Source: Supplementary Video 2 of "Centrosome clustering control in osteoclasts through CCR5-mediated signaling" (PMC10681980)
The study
The authors compare osteoclasts, the multinucleated bone-resorbing cells formed by fusion of monocyte/macrophage precursors, from wild-type mice and from mice lacking the chemokine receptor CCR5. They examine the internal organisation and function of these cells in culture.

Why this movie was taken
It is part of the live imaging of osteoclasts during differentiation and maturation. Mouse bone marrow-derived macrophages were cultured with M-CSF and RANKL to form osteoclasts. Nuclei are stained with Hoechst 33342 (blue), merged with a transmitted-light (phase-contrast) image in grey. Single panel. Images were taken every 10 min; no clock or scale bar is visible in the frames checked, and the file repeats many frames. Genotype is not labelled: the file order suggests Ccr5-deficient cells (Video 1 being wild type), but this is unsure.

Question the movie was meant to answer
Where are the nuclei within the osteoclasts, and how, if at all, do their positions change over time?

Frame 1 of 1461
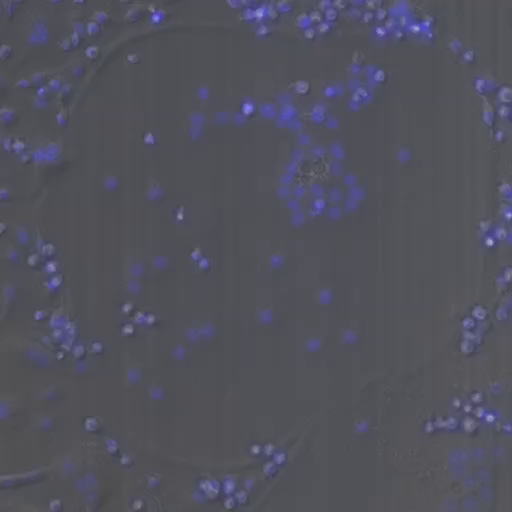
One giant osteoclast fills most of the field, already formed by fusion of many macrophages, with a smooth, arching border where its thin cytoplasm meets crowds of smaller cells. M-CSF keeps the precursors alive, and RANKL switches on the fusion and resorption programme. The fused cell pools its nuclei in one cytoplasm and, on culture plastic or glass, typically spreads behind a peripheral belt of actin podosomes, which is not labelled here. In other syncytia, microtubules, their motors and actin place the nuclei; the movie asks where osteoclast nuclei sit and whether they move. CCR5 loss might alter this through the cytoskeleton, but this cell's genotype is uncertain.

The nuclei are now unevenly distributed. About twenty Hoechst-stained nuclei surround a granular patch, probably rich in vesicles and organelles, well off the cell's centre. A chain of nuclei extends from this ring toward the upper margin, while others lie singly or in small groups across the cytoplasm. These dim, flat nuclei probably belong to the osteoclast; the brighter, compact ones with refractile bodies are more likely unfused or dying cells lying on it or at its edge. A second nuclear group at the lower right suggests a neighbouring osteoclast. A single frame cannot show whether the nuclei are gathering or dispersing.

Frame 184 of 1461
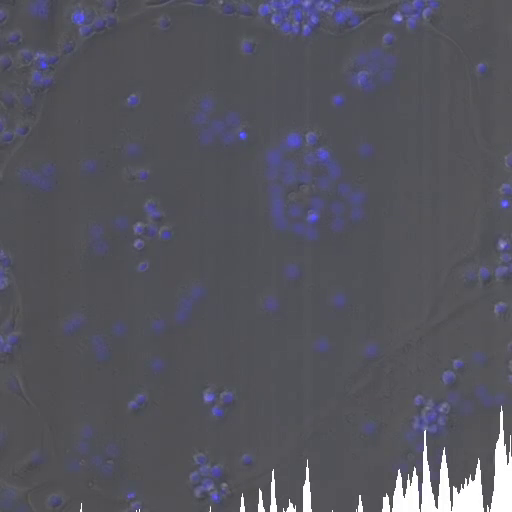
The osteoclast is enlarging by fusing with two multinucleated neighbours while it sorts its nuclei into clusters. At its left edge, the border between it and a granular cell holding a tight nuclear group disappears within about 20 min and re-forms on that group's far side. About an hour later the same happens at the lower left, where some six nuclei keep their formation as the border vanishes. Overlapping cells should keep both borders, so fusion is the better reading, and it explains part of the left margin's advance.

The chain that linked the central ring to the upper nuclei has gradually broken up. Its middle part drew into the ring, now a denser group of roughly thirty around the still granular, vacuolated patch, while its ends rounded into two smaller clusters. Nuclei were probably pulled along microtubules toward shared organising centres, perhaps near that patch, though neither is labelled. Single nuclei below the ring barely shifted, so the pull seems local rather than cell-wide.

The lower-right osteoclast stayed separate: a paired ridge sharpened between the two, then became patchier, which does not yet show fusion. The compact cells regrouped independently of the dim nuclei, supporting the view that they sit on top.

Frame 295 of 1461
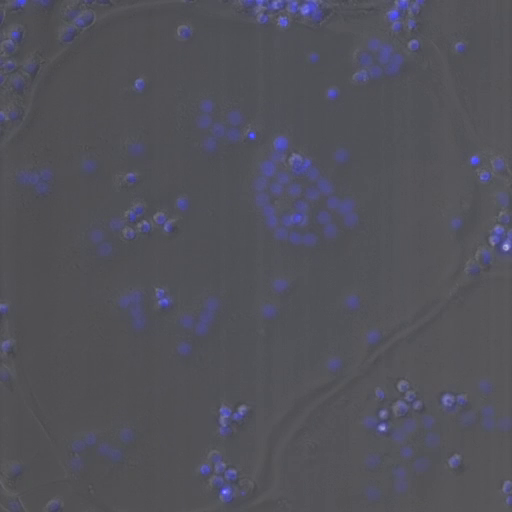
The osteoclast now mostly holds its nuclear clusters in place, with rearrangement confined to its lower left. The central group stays at roughly thirty and drifts only slightly. Its granular patch has faded and nuclei appear across the middle, although a focus change may contribute. The groups above also keep their membership. In the lower left, scattered nuclei moved inward and stacked into a short chain facing a second one, so local gathering continues, probably by microtubule motors. Single nuclei below the ring still have not joined it, which argues against one cell-wide attractor.

The neighbouring osteoclast remains separate. The paired ridge, patchy before, is now continuous and extends farther along the contact, suggesting that two actin-rich edges abut without fusing. One of the large cell's nuclei flattened against this border, then rounded up, so the edge probably pressed on it briefly. The neighbour's own nuclei moved farther into view and lie loosely spread.

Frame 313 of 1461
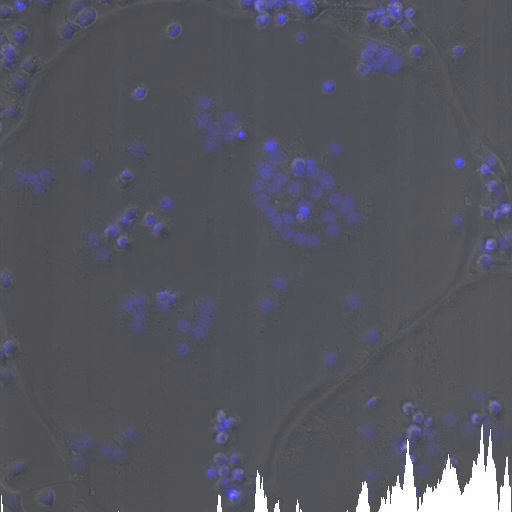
The osteoclast is holding its nuclei in place over this short interval. The central group keeps its roughly thirty members and shape, the two facing chains at the lower left stay apart, and the single nuclei below the ring barely shift. Stable spacing suggests the clusters are anchored, probably by microtubules and actin, rather than still being drawn together. The upper-right group looks slightly tighter, but softer focus on the dim nuclei makes that uncertain.

The compact cells move more. Those left of the central group spread apart, the lower clumps rearrange, and cells along the right margin change places while nearby osteoclast nuclei stay put, again fitting cells lying on or beside the syncytium. The border with the neighbour remains unbroken, so fusion is still not evident; its lower stretch has shifted slightly toward the neighbour, perhaps as the large cell's edge pushes forward. The white spikes are an image artefact hiding part of the neighbour, so its missing nuclei are not a loss.

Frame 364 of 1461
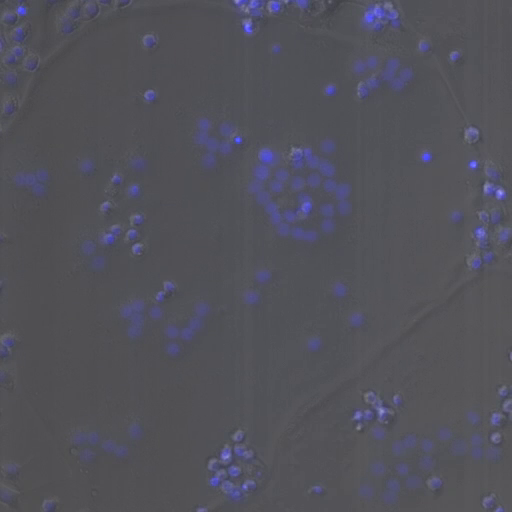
The osteoclast is shifting whole sets of nuclei while keeping them grouped. The five single nuclei below the ring drift steadily up and away from the neighbour's border in nearly unchanged formation, while the group above and left of the ring moves toward mid-cell. Opposite directions rule out stage drift, and shared movement suggests that flowing or contracting cytoplasm carries the lower set, rather than motors pulling each nucleus separately. The ring keeps roughly thirty nuclei and becomes slightly narrower, but the singles do not join it. The lower-left chains edge closer without merging.

The upper-right nuclear group loosens and spreads inward, so the possible tightening noted earlier did not last; anchorage is also less rigid than I suggested.

About twenty of the neighbour's nuclei are now in view, having advanced toward the large cell. The ridge between them is fainter but traceable, and no nuclei cross, so fusion is still not evident. Compact cells near its lower end gather into one clump.

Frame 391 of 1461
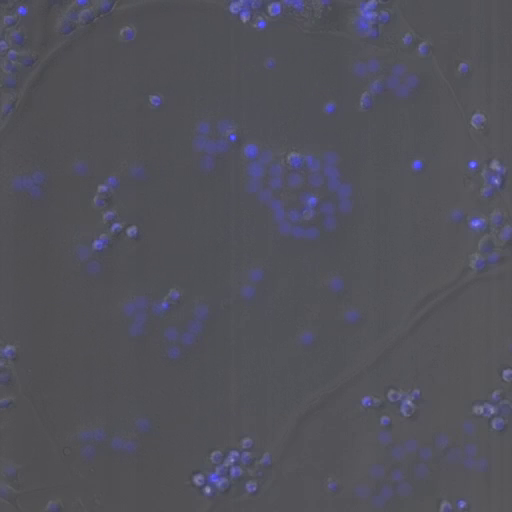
The osteoclast keeps its nuclei grouped while different parts of its cytoplasm carry them in different directions. The five single nuclei below the ring drift a little farther up and left in almost fixed formation, and the group near the cell's lower-left margin now moves inward as a set. Meanwhile, the nuclei nearest the left edge move slightly outward. This patchwork fits local flow or contraction, probably actomyosin-driven, better than a single cell-wide pull. The ring's lower rim stays nearly still, but an outlying nucleus at its upper right draws in against it, suggesting short-range gathering, perhaps along microtubules. The facing chains remain separate.

The neighbour's nuclei slide along the shared border and slightly away from it, so their earlier advance has not continued. The border is again a clear double ridge, though focus may help, and no nuclei cross, so the cells still appear unfused. The compact cells over the neighbour pack into a rosette, then split apart while the dim nuclei keep their arrangement.

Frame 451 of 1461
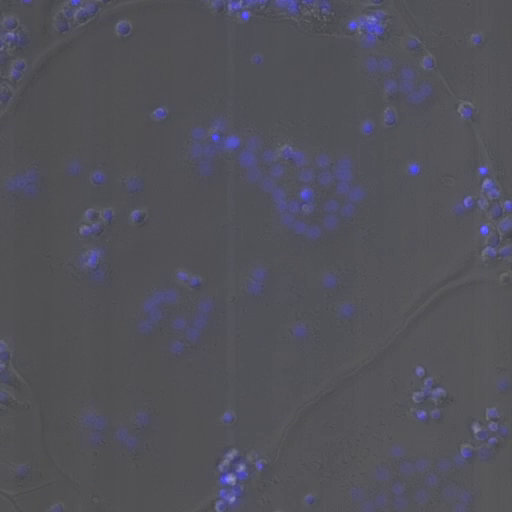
The osteoclast is gathering nuclei locally again, most clearly at its lower left, where the two facing chains are closing into a horseshoe around a clear patch. The left chain swings inward and its upper nuclei now nearly bridge the gap, while the right chain barely moves. This layout begins to resemble the central ring, so nuclei may be collecting around a shared, unlabelled microtubule-organising centre.

The central ring is stretching rather than tightening. Its lower rim holds still while its upper-left arm extends toward the neighbouring group and its right side follows the upper-right group outward. Uneven cytoplasmic flow, perhaps driven by actomyosin, could stretch it without breaking its links. Below it, the close pair and the three spaced nuclei converge slightly, so they do not form one rigid set.

The neighbour's nuclei retreat farther from the border, which stays continuous with none crossing, giving no sign of fusion. The compact cells regroup on their own again.

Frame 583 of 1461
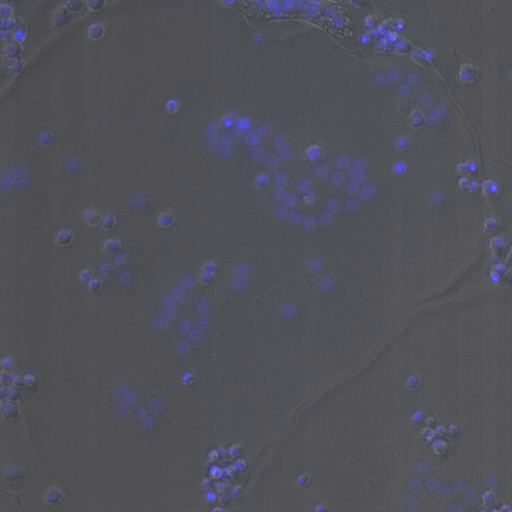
The osteoclast is drawing several nuclear groups inward without merging them. The lower-left margin group travels farthest, moving inward and packing tighter; the singles below the ring drift up and left, narrowing the gap to it. The group at the ring's upper left closes in too, but nuclei near the left edge and upper right move outward, so this remains regional, probably cytoskeletal flow. The horseshoe has not rounded into a second ring as I suggested: its left chain straightens and slides toward the right one.

A brightly stained compact nucleus leaves the ring by crossing its rim without displacing the dim nuclei, strong support for a cell lying on top. Two other bright nuclei travel with the upper-left group, so brightness alone does not identify outsiders. Left of the horseshoe, dispersing compact cells uncover dim nuclei probably already there.

The neighbour's nuclei retreat further, and a wedge widens at the upper end of the shared border, suggesting the two edges are parting there rather than fusing.

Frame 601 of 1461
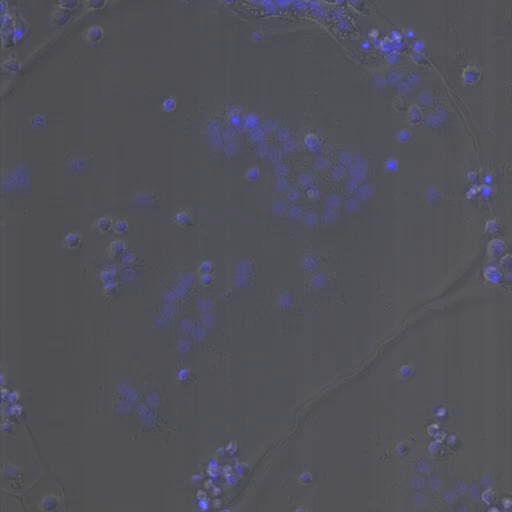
The osteoclast continues its slow regional transport, with most nuclear groups moving inward while keeping their membership. The ring's left side climbs and slides against the incoming upper-left group, so the two nearly form one continuous band, while the right side barely moves. The three singles below again drift up and left toward the near-stationary horseshoe, and the lower-left group tightens slightly. Dim nuclei left of the horseshoe and two near the left edge now shift inward, so the outward drift seen there before has not persisted. This fits slow, changeable actomyosin flow, with microtubule links probably holding neighbours together.

The bright nucleus that left the ring keeps moving away, and compact cells left of the horseshoe move over the dim nuclei there, consistent with cells lying on top.

The neighbour's nuclei have stopped retreating, yet the wedge at the upper end of the shared border runs slightly farther down. The two edges therefore still seem to be parting, with no nuclei crossing.

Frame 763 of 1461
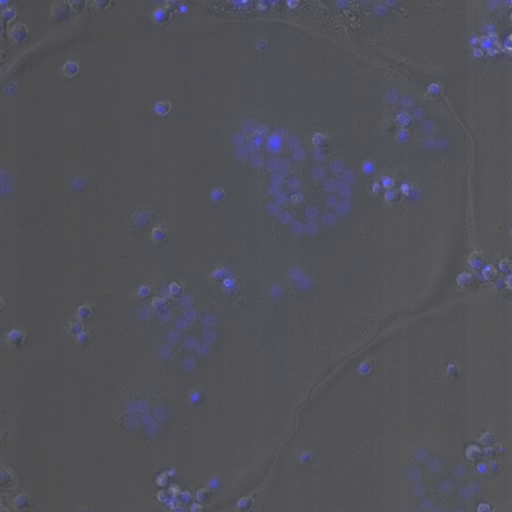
The osteoclast is now drawing its nuclei inward from several sides, although groups still join as neighbours rather than pooling into one mass. The upper-left group slides toward and partly along the ring, while the ring's right side comes in and narrows it, reversing the earlier stretching. Dim nuclei left of the horseshoe move down to its open upper end, making the strongest case since the chains closed that nuclei collect there, probably through microtubule links. The pair and three singles below the ring move closer to the horseshoe, still without joining it. Nuclei at the left edge go outward again, so the flow remains regional.

The upper-right nuclei shift inward as the cell's right corner rounds back and the wedge beside the neighbour widens. Margin retraction, perhaps actomyosin-driven, may carry them. The neighbour's nuclei stay away from the border, and none cross it.

One compact clump travels from the right margin into the interior, while another crosses outward over the upper-right border, again consistent with cells lying on top.

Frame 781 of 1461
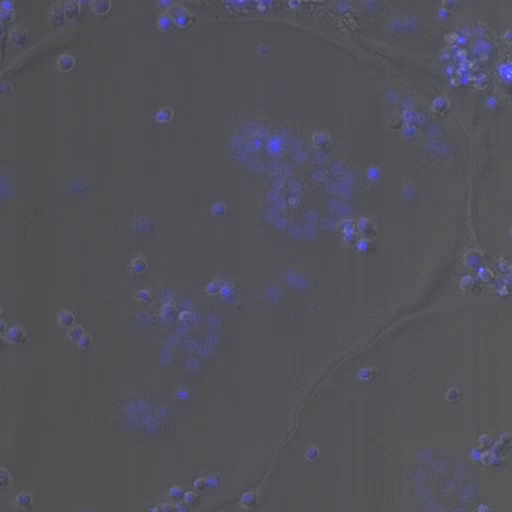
The osteoclast keeps its nuclear groups intact while most of them slide a short way together, about a third of a nuclear width in some 20 min, toward the lower border. The upper-left group still abuts the ring and moves with it, and the singles below edge slightly farther toward the horseshoe without joining it, whereas the lower-left cluster barely shifts. The lower nuclei of the upper-right group instead move slightly outward. Shared but regional motion of this kind fits local cytoplasmic flow better than a steady pull toward one centre.

The compact cells are far more active. One clump moves from the ring's right side to its lower right rim, uncovering a dim nucleus that stays nearly still. This again fits motile cells crossing the syncytium's surface. Outside the upper-right corner, a much larger crowd gathers, another osteoclast's edge closes against the large cell's to form a paired ridge, and beyond it a tight mass of bright nuclei with coarse vesicles comes into view. The border below remains continuous, with no nuclei seen crossing, so fusion is still not evident.

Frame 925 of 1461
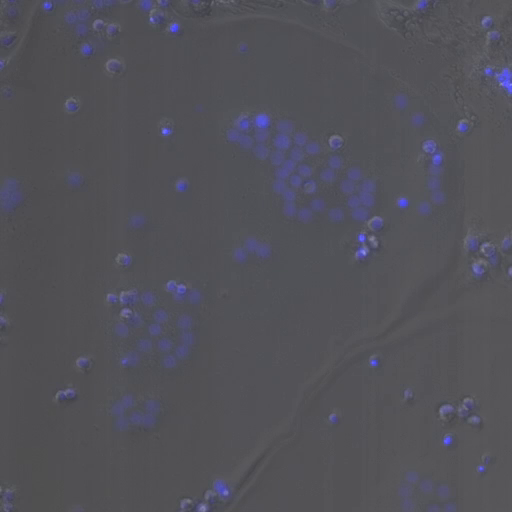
The osteoclast is now spreading its nuclei out rather than concentrating them. The upper-right group steadily unpacks from a clump into an arc beside the right margin, and the formerly isolated nucleus below it reaches the arc's lower end. Cytoplasm flowing along that edge, or tracks parallel to it, could align them this way; neither is labelled. The ring shifts up and right and stretches with the upper-left group into a looser band, though sharper focus also separates the nuclei.

The horseshoe moves left and opens out, weakening my idea that its nuclei collect at one centre. The singles keep moving up and left, but the gap to it widens, so their earlier approach was not recruitment. At the upper left, the margin shifts outward and a few dim nuclei now lie inside, possibly by fusion or overlap.

Outside the upper-right margin, another osteoclast appears to collapse. Early in the interval its thin sheet gives way to coarse vesicles, and the compact crowd above it moves off. A dense mass of bright nuclei stays fixed beside the residue, as a contracted and probably dying syncytium would leave. The lower-right neighbour stays spread, and its edge separates more clearly along the lower border, with no nuclei crossing.

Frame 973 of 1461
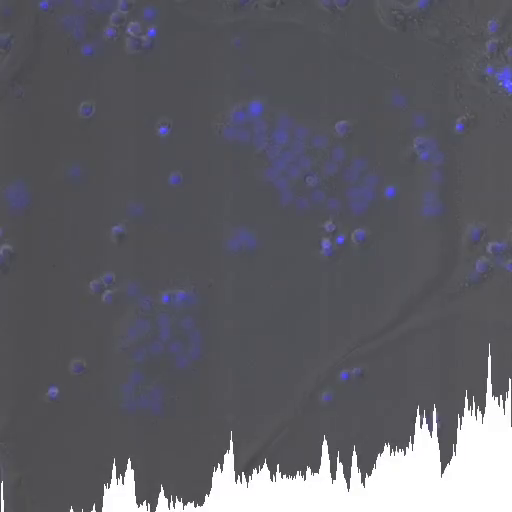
The osteoclast is carrying its central nuclei toward its upper margin as a unit, while its lower groups converge. The ring and the joined upper-left group rise together, and the singles below keep pace while packing more tightly, so ring and singles are probably riding the same cytoplasmic flow. Two isolated nuclei farther left also rise, but those highest beside the right margin barely move, which rules out stage drift.

The lower-left cluster climbs while the horseshoe slips slightly down and right, roughly halving the gap between them, although they have not merged. The left-edge group turns inward, and nuclei at the arc's lower end bunch together. The spreading noted earlier was therefore neither cell-wide nor sustained. Softer focus makes nuclei within each group hard to separate.

The visible border still separates the osteoclasts, with no nuclei seen crossing; the white artefact hides much of the neighbour. A compact cell over the neighbour briefly elongates as it travels to join another near the border, as a motile mononuclear cell would.

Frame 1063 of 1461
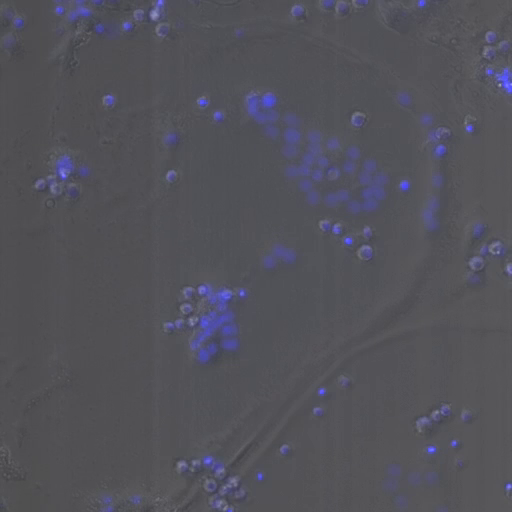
The osteoclast is retracting its left side and sweeping the nuclei there inward. A sharp edge crosses the left-edge group over about an hour, tears, and leaves a granular strand and fine fibres on the substrate. The left-edge nuclei travel in with it, then stop as a tight clump left behind by the withdrawing cytoplasm. Farther in, the lower-left cluster closes the remaining gap and joins the horseshoe, and the combined set packs tightly while sliding toward mid-cell. Its nuclei become about twice as bright while the ring's barely change, so packing and rounding matter more than focus.

The shift toward the right margin is graded. The lower-left nuclei travel farthest, the ring and singles less, and the right arc hardly at all, flattening into a line along its margin. That gradient suggests contraction began on the left, probably by actomyosin as adhesion failed there. The singles reverse their earlier drift, showing flow can change direction.

Compact cells arrive with the left-edge nuclei and collect against the merged cluster, so some may be carried on the moving surface rather than crawling independently.

With the artefact gone, the neighbour's visible nuclei lie loosely grouped far from the border. The wedge between the cells has deepened, without visible fusion.

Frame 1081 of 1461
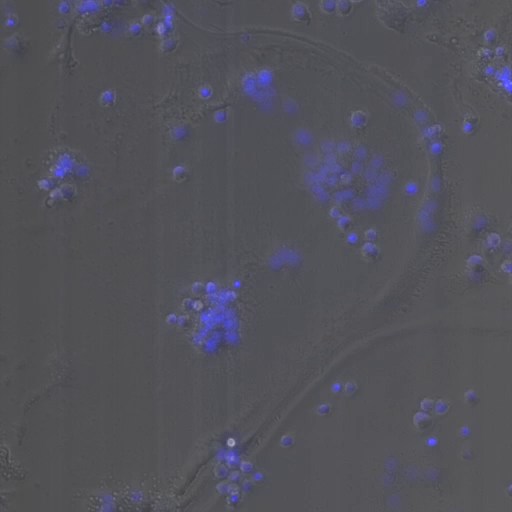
The osteoclast is splitting its central nuclear band in two. The upper-left group climbs toward the upper margin while the ring moves the other way and packs into a dense, rounded mass, leaving only a couple of nuclei in the gap. The links between these groups are therefore weaker than their long contact implied. Opposing cytoplasmic flows, probably actomyosin-driven, could have pulled them apart, although softer focus on the ring exaggerates its packing.

The right margin draws inward before the band parts. Its edge becomes a sharp ridge with a granular strip outside it, probably retraction fibres or membrane left on the substrate, and the wedge beside the neighbour widens. The arc of nuclei shifts slightly inward with that margin, so contraction is not confined to the left side, as I suggested. The merged lower-left cluster becomes rounder and stays together, and the singles move only slightly right. The neighbour's visible nuclei remain far from the border, with no sign of fusion.

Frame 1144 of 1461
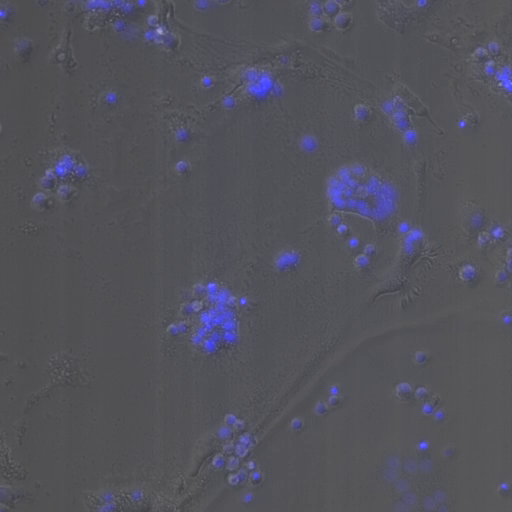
The osteoclast's right side appears to be collapsing, with its cytoplasm pulling back around separate nuclear groups. The ring shrinks early into a compact oval about half its former area and then nearly holds its size. A sharp curved edge next appears along its lower rim, as if a thin sheet of cytoplasm has torn or retracted there. The smooth right margin fades and breaks up; its nuclei, formerly one arc, gather into two clumps. The lower clump sits in a contracted body with splayed processes, probably retraction fibres still attached to the substrate.

Loss of the peripheral podosome belt under continuing actomyosin tension could produce this. Cell death or fission into smaller cells are alternatives. The ring's nuclei nearly double in peak brightness while its total Hoechst signal stays about the same and the neighbour's nuclei do not brighten comparably. They are therefore stacking, rounding or starting to condense, rather than the whole field coming into focus. Neither fragmentation nor clean separation is evident.

The singles below the ring condense into one clump, while the lower-left cluster hardly moves. The neighbour keeps its smooth border, so the collapse is not field-wide.

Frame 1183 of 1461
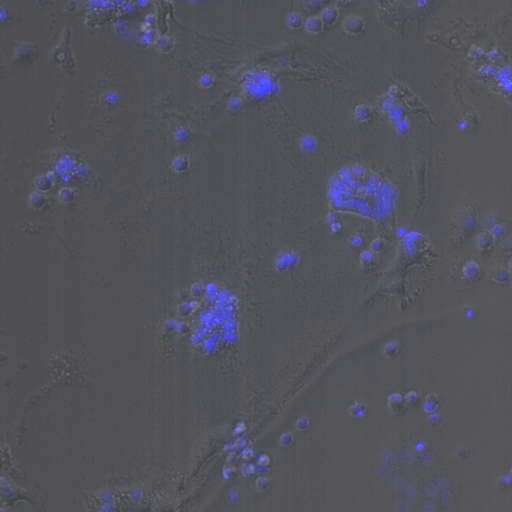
The osteoclast's collapse has largely stalled, leaving its nuclei almost fixed in the groups formed during the contraction. The compact ring, the curved edge beneath it, the lower-left cluster and the clumped singles all hold their places. Probably much of the actomyosin tension has been spent, or the remaining cytoplasm is too poorly attached or too inactive to keep flowing.

Only the right-hand remnants still change much. The splayed processes on the lower body shorten and become beaded, and its outline fades, as retraction fibres would when they detach or break down. Above it, the lowest nucleus draws up against its clump while a nearby long process fades. The nuclei of the main clusters stay roughly two to four times brighter than when the cell was spread, and the ring's brighten slightly further. They may be rounding in thick remnants or beginning to condense, so early death is possible, although no nucleus clearly fragments.

Compact cells keep rearranging below the ring and over the neighbour, so the stillness is specific to the syncytium's nuclei, not a culture-wide arrest. The neighbour keeps its smooth border and its loosely spaced, dim nuclei barely shift.

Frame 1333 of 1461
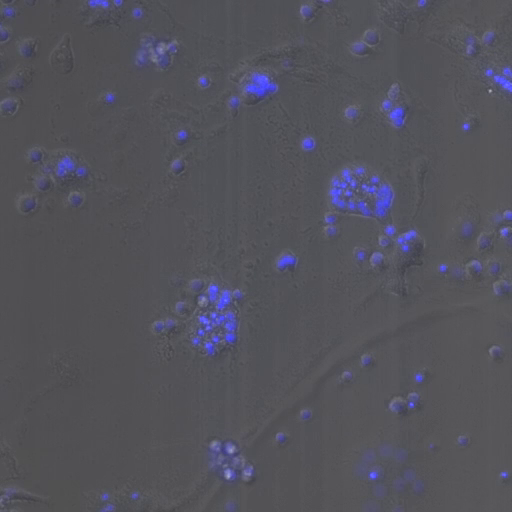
The collapsed osteoclast now looks as though it is dying, with its nuclei condensing where they lie. In the former ring, the hazy mass of nuclei resolves into small, bright, separate Hoechst spots about two-thirds as wide as the nuclei were while the cell was spread. Most of this happens in the first 80 min or so, and little changes afterwards. The merged lower-left cluster was already bright and only sharpens. Both groups stay in place, as expected if chromatin is compacting (pyknosis) in a cell that no longer moves its nuclei. Sharper focus, or nuclei rounding up in a thicker remnant, could contribute, but the neighbour's nuclei remain broad and dim. Clear nuclear fragmentation is still lacking, so another form of death is possible.

The remnants also round up. The lower right body loses its splayed processes and keeps a short stalk, while the upper clump becomes more compact. The granular strip left along the shared border fades, probably as adherent membrane breaks down.

The neighbour keeps its smooth edge, and its nuclei drift slightly left as a loose group. Compact cells still migrate and regroup, so the failure is local to the syncytium.

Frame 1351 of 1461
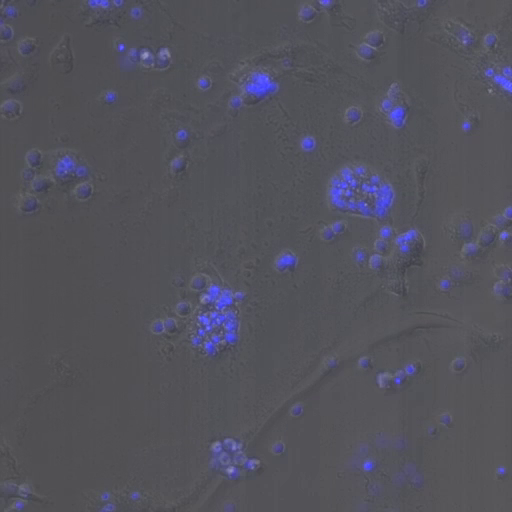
The neighbouring osteoclast, stable until now, is starting to pull back its upper right margin. Its broad, smooth arc first narrows into a finer ridge, then draws inward and splits into two sharp lines, with a granular patch left where the border flattens toward the right. The large cell's right margin showed a similar ridge and granular strip before it collapsed, so the neighbour may be losing podosome adhesion there under actomyosin tension. A local fold or passing ruffle is also possible, because the rest of its edge stays smooth. The neighbour's dim nuclei shift slightly toward the border but remain broad and loosely spaced, with no sign of condensation.

The collapsed osteoclast's condensed nuclei stay locked in their groups, consistent with a dead or dying syncytium that has stopped transporting them. Compact cells remain motile: the upper-left clump opens into a row, and several over the neighbour line up.

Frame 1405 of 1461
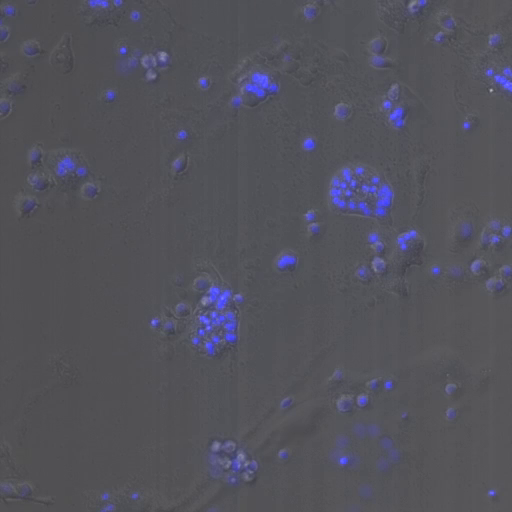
The neighbouring osteoclast is now retracting along much of its upper border, so the local fold or passing ruffle I allowed for is less likely. Its split edge first merges into one smooth arc, then moves inward, fastest late in the interval. A faint line remains along part of the former lower-left border, probably membrane or adhesive residue, while the new edge becomes broad and low in contrast. Weakening podosome adhesion under actomyosin tension would explain this, although neither is labelled.

The neighbour's nuclei shift away from the right side and spread into an open ring around a clear patch, resembling the large cell's earlier ring. Cytoplasmic flow could carry them there, with microtubules perhaps setting their spacing. They stay broad but brighten by about a third, perhaps as the cytoplasm around them thickens, so retraction has begun without clear nuclear condensation. Compact cells near the edge move inward too, some perhaps carried by it.

The collapsed osteoclast's condensed nuclei remain fixed. Its right-hand remnant continues to fade, consistent with death.

